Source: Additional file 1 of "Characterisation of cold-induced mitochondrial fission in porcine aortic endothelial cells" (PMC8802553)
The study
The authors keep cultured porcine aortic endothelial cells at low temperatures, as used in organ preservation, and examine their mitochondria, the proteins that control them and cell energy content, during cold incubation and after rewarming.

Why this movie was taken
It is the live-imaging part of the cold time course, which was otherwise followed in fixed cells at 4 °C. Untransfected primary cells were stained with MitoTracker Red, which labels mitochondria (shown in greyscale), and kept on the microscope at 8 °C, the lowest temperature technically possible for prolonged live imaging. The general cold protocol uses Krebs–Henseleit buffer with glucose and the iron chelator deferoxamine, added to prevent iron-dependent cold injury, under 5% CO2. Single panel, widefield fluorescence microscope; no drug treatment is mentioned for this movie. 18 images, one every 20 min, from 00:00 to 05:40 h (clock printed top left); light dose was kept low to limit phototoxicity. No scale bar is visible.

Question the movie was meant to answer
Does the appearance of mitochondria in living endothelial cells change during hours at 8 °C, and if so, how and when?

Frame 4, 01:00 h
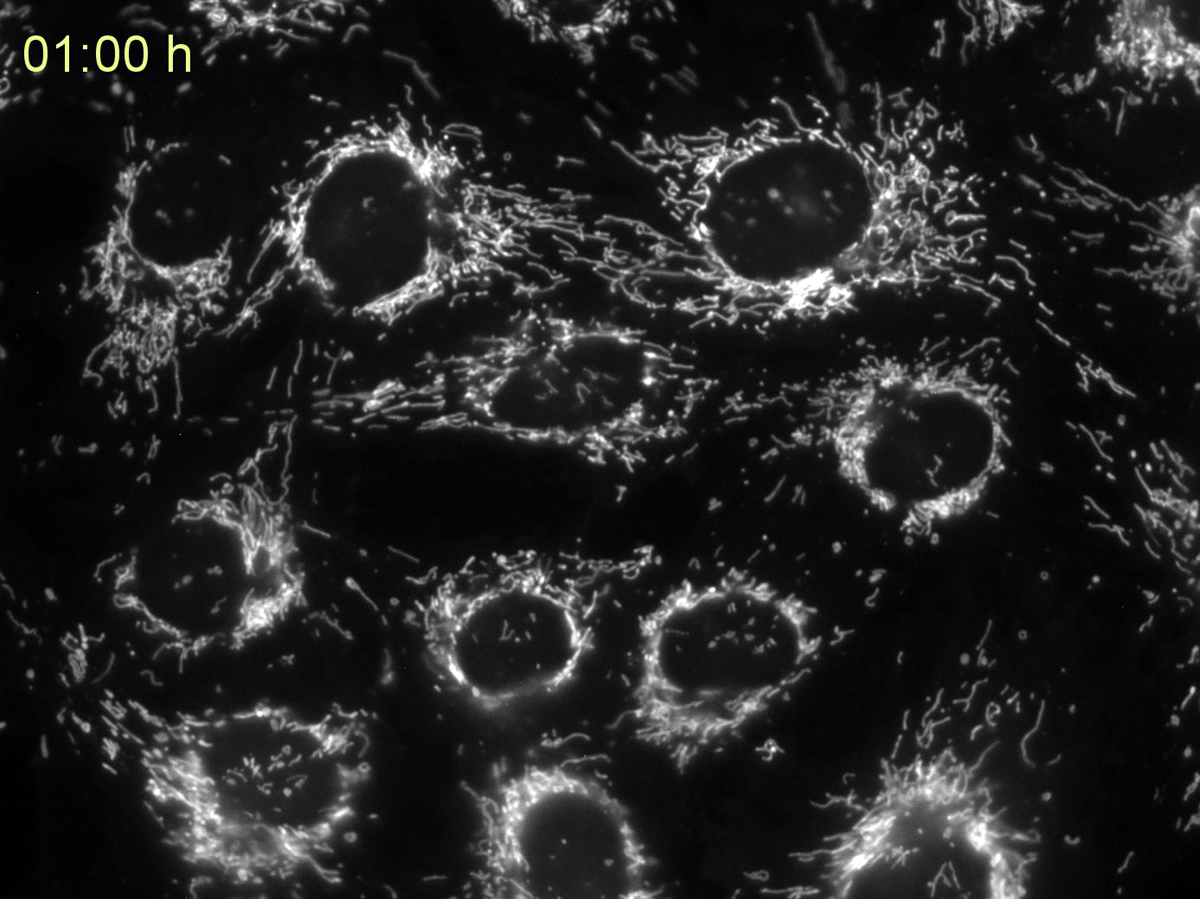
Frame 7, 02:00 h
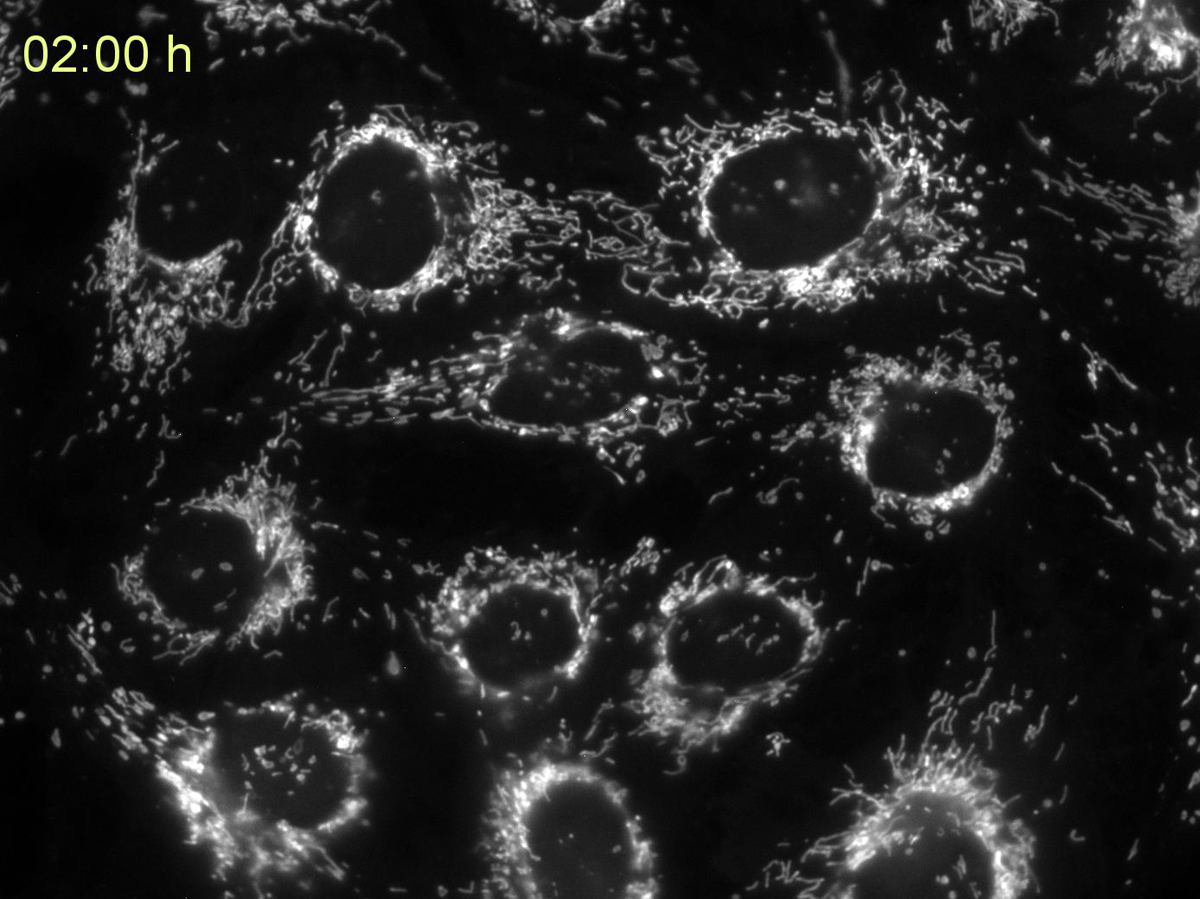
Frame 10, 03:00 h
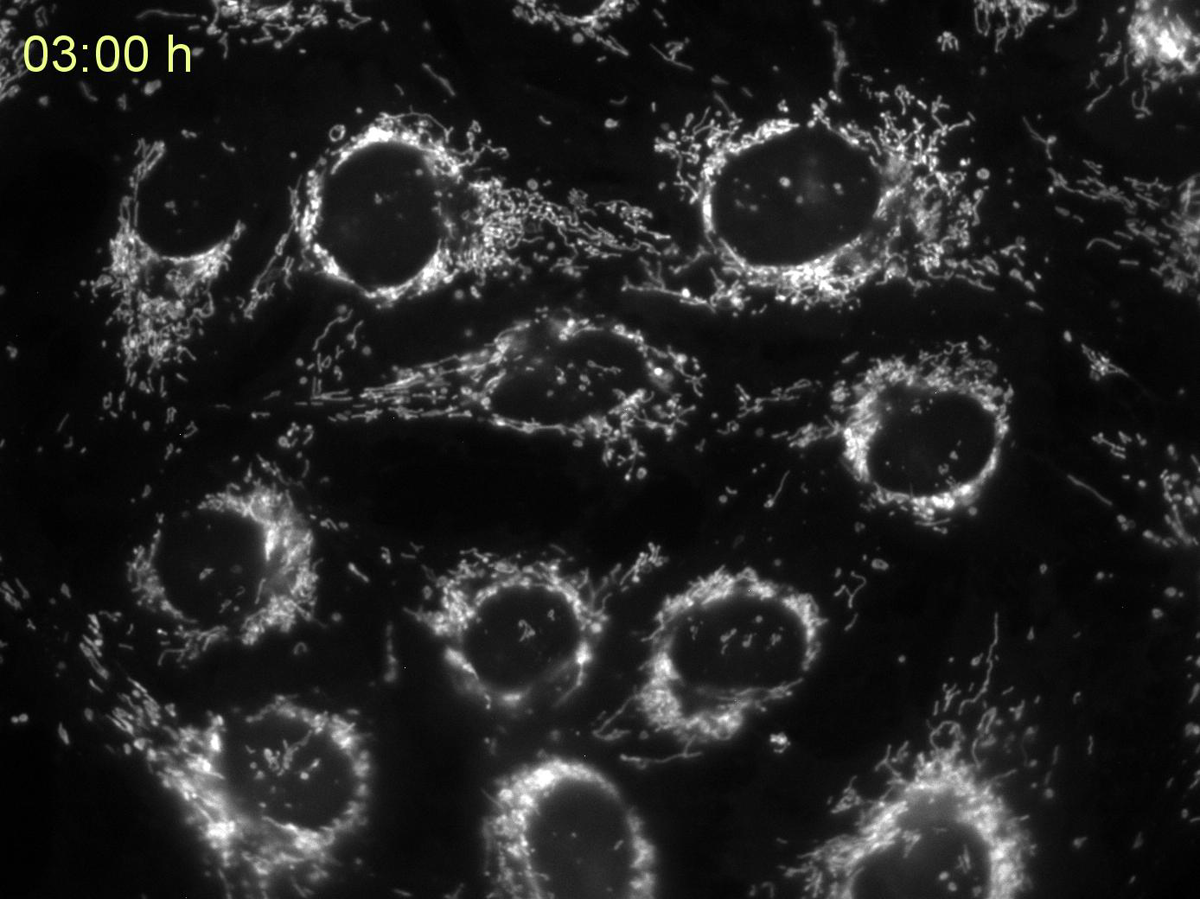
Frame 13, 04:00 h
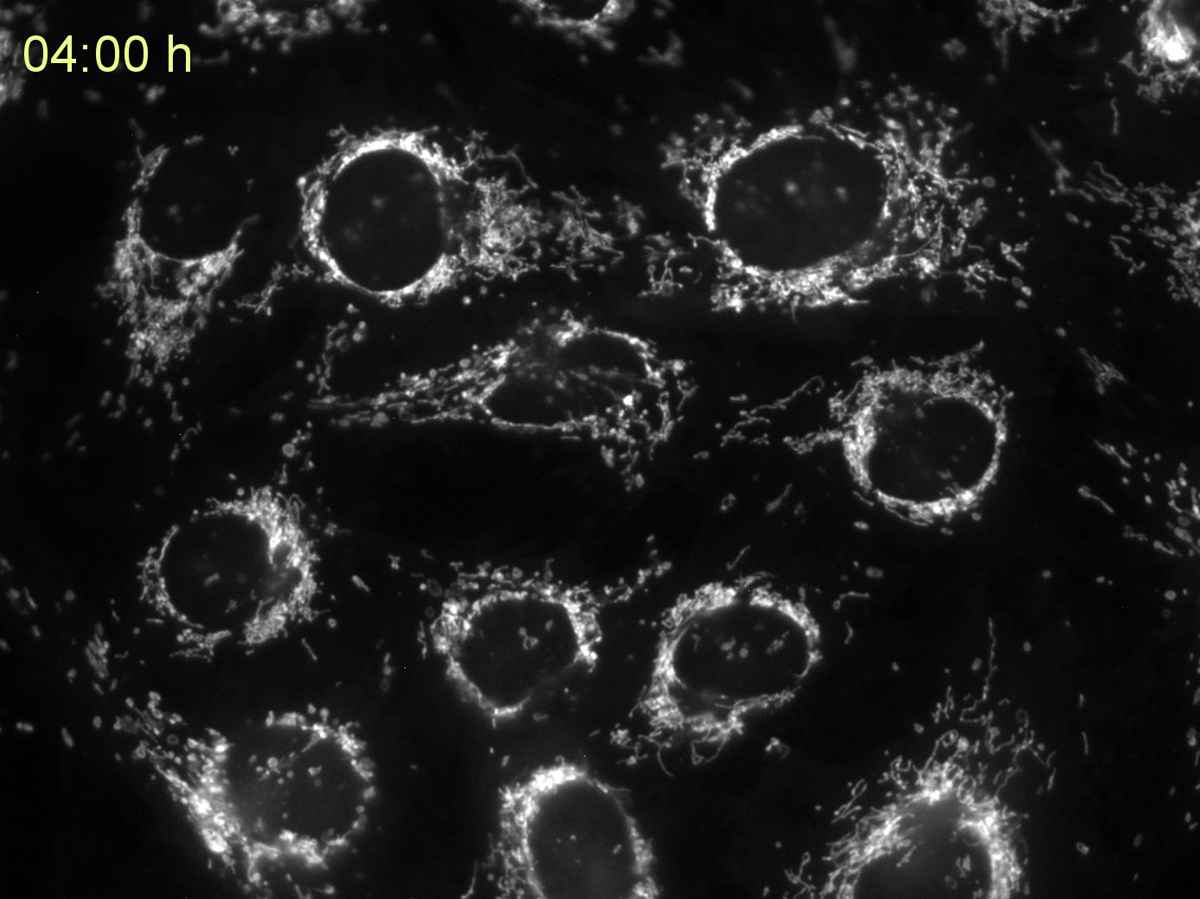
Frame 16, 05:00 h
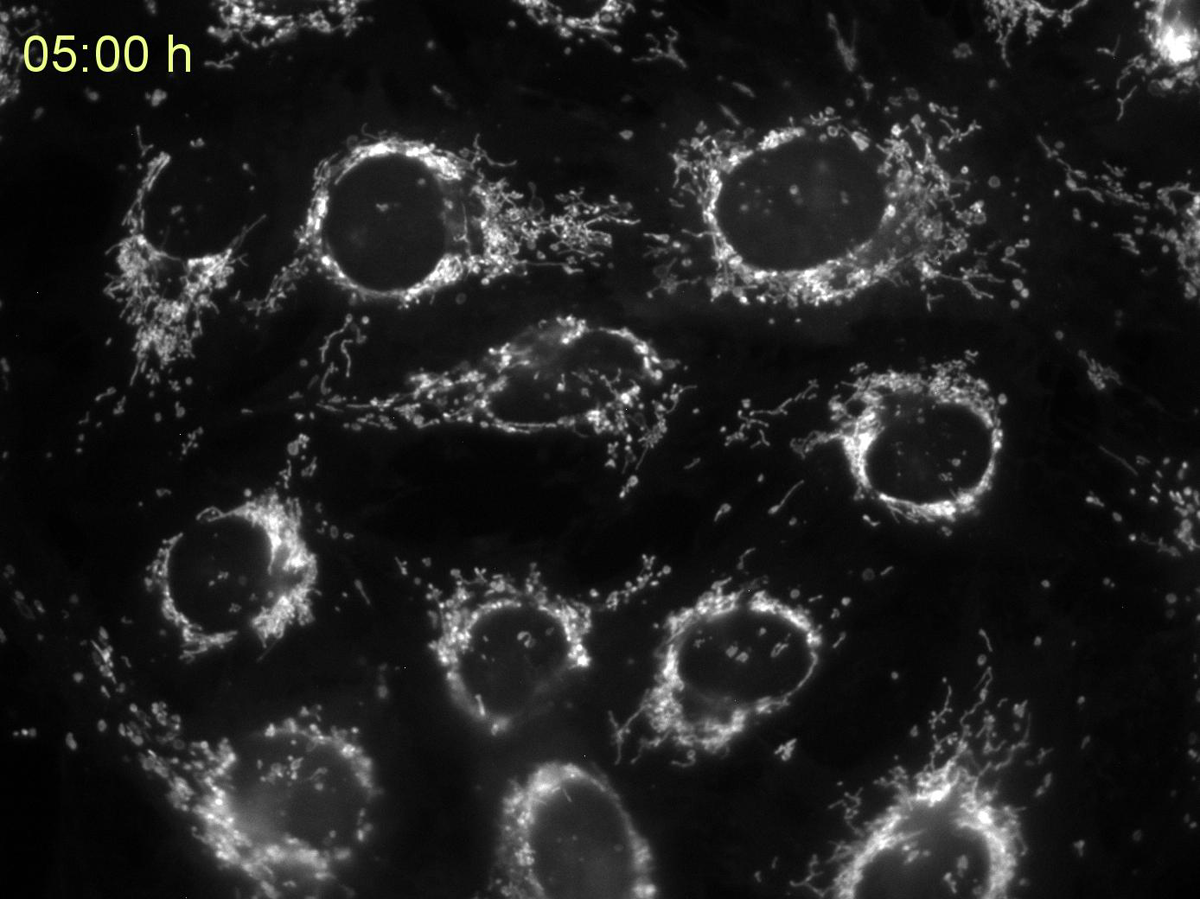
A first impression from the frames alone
A tiny group seems to join, round up and become threadlike again in the cold. Seen: separate rods at 01:00 appear as longer looped threads by 01:40-02:00 and a nearly closed loop at 02:40. They look shorter and rounded at 03:40-04:00, are blurred at 04:20-04:40, then form a long winding thread at 05:00 and a branched thread at 05:40. The notes report the final connected thread but not this sequence. Inference: fusion, or reversible rounding and re-extension, may continue at 8 °C while the adjacent process fragments only a short distance away. The group is sparse enough to follow, but end-to-end contact, import of another thread or refocusing could imitate it.

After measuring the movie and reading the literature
Mitochondrial threads meet and part in the cold
In one sparse patch at 8 °C, mitochondrial threads look joined in 2 of 14 sharp frames (2:20 and 5:40 h), about as often as small random movements would bring them together, and the supposed rounding-up and re-threading in between is not supported.

Whether mitochondria fused here cannot be tested: that needs matrix mixing and z-stacks, and this movie has one label, one plane and one picture every 20 min. The test that could be run went against needing fusion. Jittering the observed pieces at random gave one object of at least 100 px in 3-36% of trials, against 2 of 14 sharp frames in the real group. The jitter sizes were assumed, so this shows that chance contact is sufficient, not that it is the cause.

What is seen is one sparse group above the tip of an elongated cell's process. Rods at 01:00 become two long threads by 01:40-02:00; a strand links them into an open loop at 02:20; the loop has largely parted at 02:40. Separate threads at 05:00-05:20 form one branched figure at 05:40. Bridge brightness rises from 0.08 to 0.74-0.85 of thread brightness at the first join and from 0.13-0.25 to 0.71-0.81 at the second; along single threads it is 0.52-0.91. The three pieces at 05:00 total 128 px, close to the 117-144 px figure, so nothing need have grown. The lower strand leaves focus at 05:20 and returns. Junctions at 02:20 are brighter than nearly all the arms, as with overlapping ends; those at 05:40 are not, which counts against a simple crossing. The late join fails at a stricter threshold and has no later frame.

The rounding-and-return sequence is not supported. At 03:40-04:00, as sharp as the last frame, threads of 33-42 px remain with round bodies beside them. Against me, total length does drop, and artificial blur explains only part of the low at 04:20-04:40. In 0 of 3 other sparse patches did blobs become threads.

Around the group, fission goes on as the authors report: the adjacent process falls from 27-32 to 11-16 px per object and the sparse field from about 20 to 11 px, the latter partly through worsening focus. The same measure rises on rewarming.

The paper already infers cold auto-fusion from fixed donuts and lassos, and long Opa1 persists at 3-6 h. Its sequel finds marked fission persisting at 10-15 °C. Joining and parting is routine in other cultured cells. What is left as new is one time-lapse example of threads meeting in the cold, cause untested; I put true fusion at about 15%, by judgement.

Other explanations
1) True fusion at 8 °C at one or both joins, about 15%. For: thread-like bridge brightness, no additive signal at the frame-18 junction, and long Opa1 bands still present at 3-6 h at 4 °C in Fig 9; the paper argues that auto-fusion occurs in the cold. Against: chance contact is frequent enough; join one is largely undone within 20 min; join two is seen only in the last frame; no mixing test.
2) Reversible rounding and re-extension, about 3%. For: falling total length to frame 13, round bodies nearby. Against: threads persist in sharp frames 12-13 and 0 of 3 other patches re-thread.
3) One continuous thread throughout, about 4%. Against: pieces apart in sharp frames 7 and 16, bridge 0.08-0.25.
4) Import of threads from neighbouring regions: contributory; identity across 20 min is not secure.

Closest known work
Nearest: PMC8802553 (opened): same cells and movie, infers auto-fusion in the cold from donuts and lassos. Left as new: only a time-lapse example of separate threads meeting, in 1 group, with fusion unproven. 
PMC11235264 (passages opened): same group and cells; marked fission persists after 2 h rewarming at 10 or 15 °C, some re-fusion at 21 °C; speaks against net re-threading at 8 °C but does not exclude rare single events. 
PMC3359327 (passages opened): HeLa and mouse fibroblasts; fusion-fission and fission-fusion pairs are routine over tens of seconds; no cold condition in the passages read. 
PMC5666842 (passages opened): Arabidopsis mitochondria fragment within 1 h at 4 °C and revert by 24 h still in the cold; fusion not tested. 
PMC5686174 (passages opened): HEK293 networks disperse at 4 °C; no tracking of joins in the passages read.

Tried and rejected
Rounding then re-threading: not supported, threads persist in sharp frames 12-13. Growth of a new thread by 05:40: rejected, length is already there in pieces at 05:00. Focus as the whole cause of the 04:20-04:40 dip: only partly supported; blur gives 126-112 px, measured 76-85 px. Simple crossing at frame 18: not supported by junction brightness. Two crops chosen as other sparse groups held too few threads and were replaced. Length-weighted field means are unstable because of clumps; plain means were used.

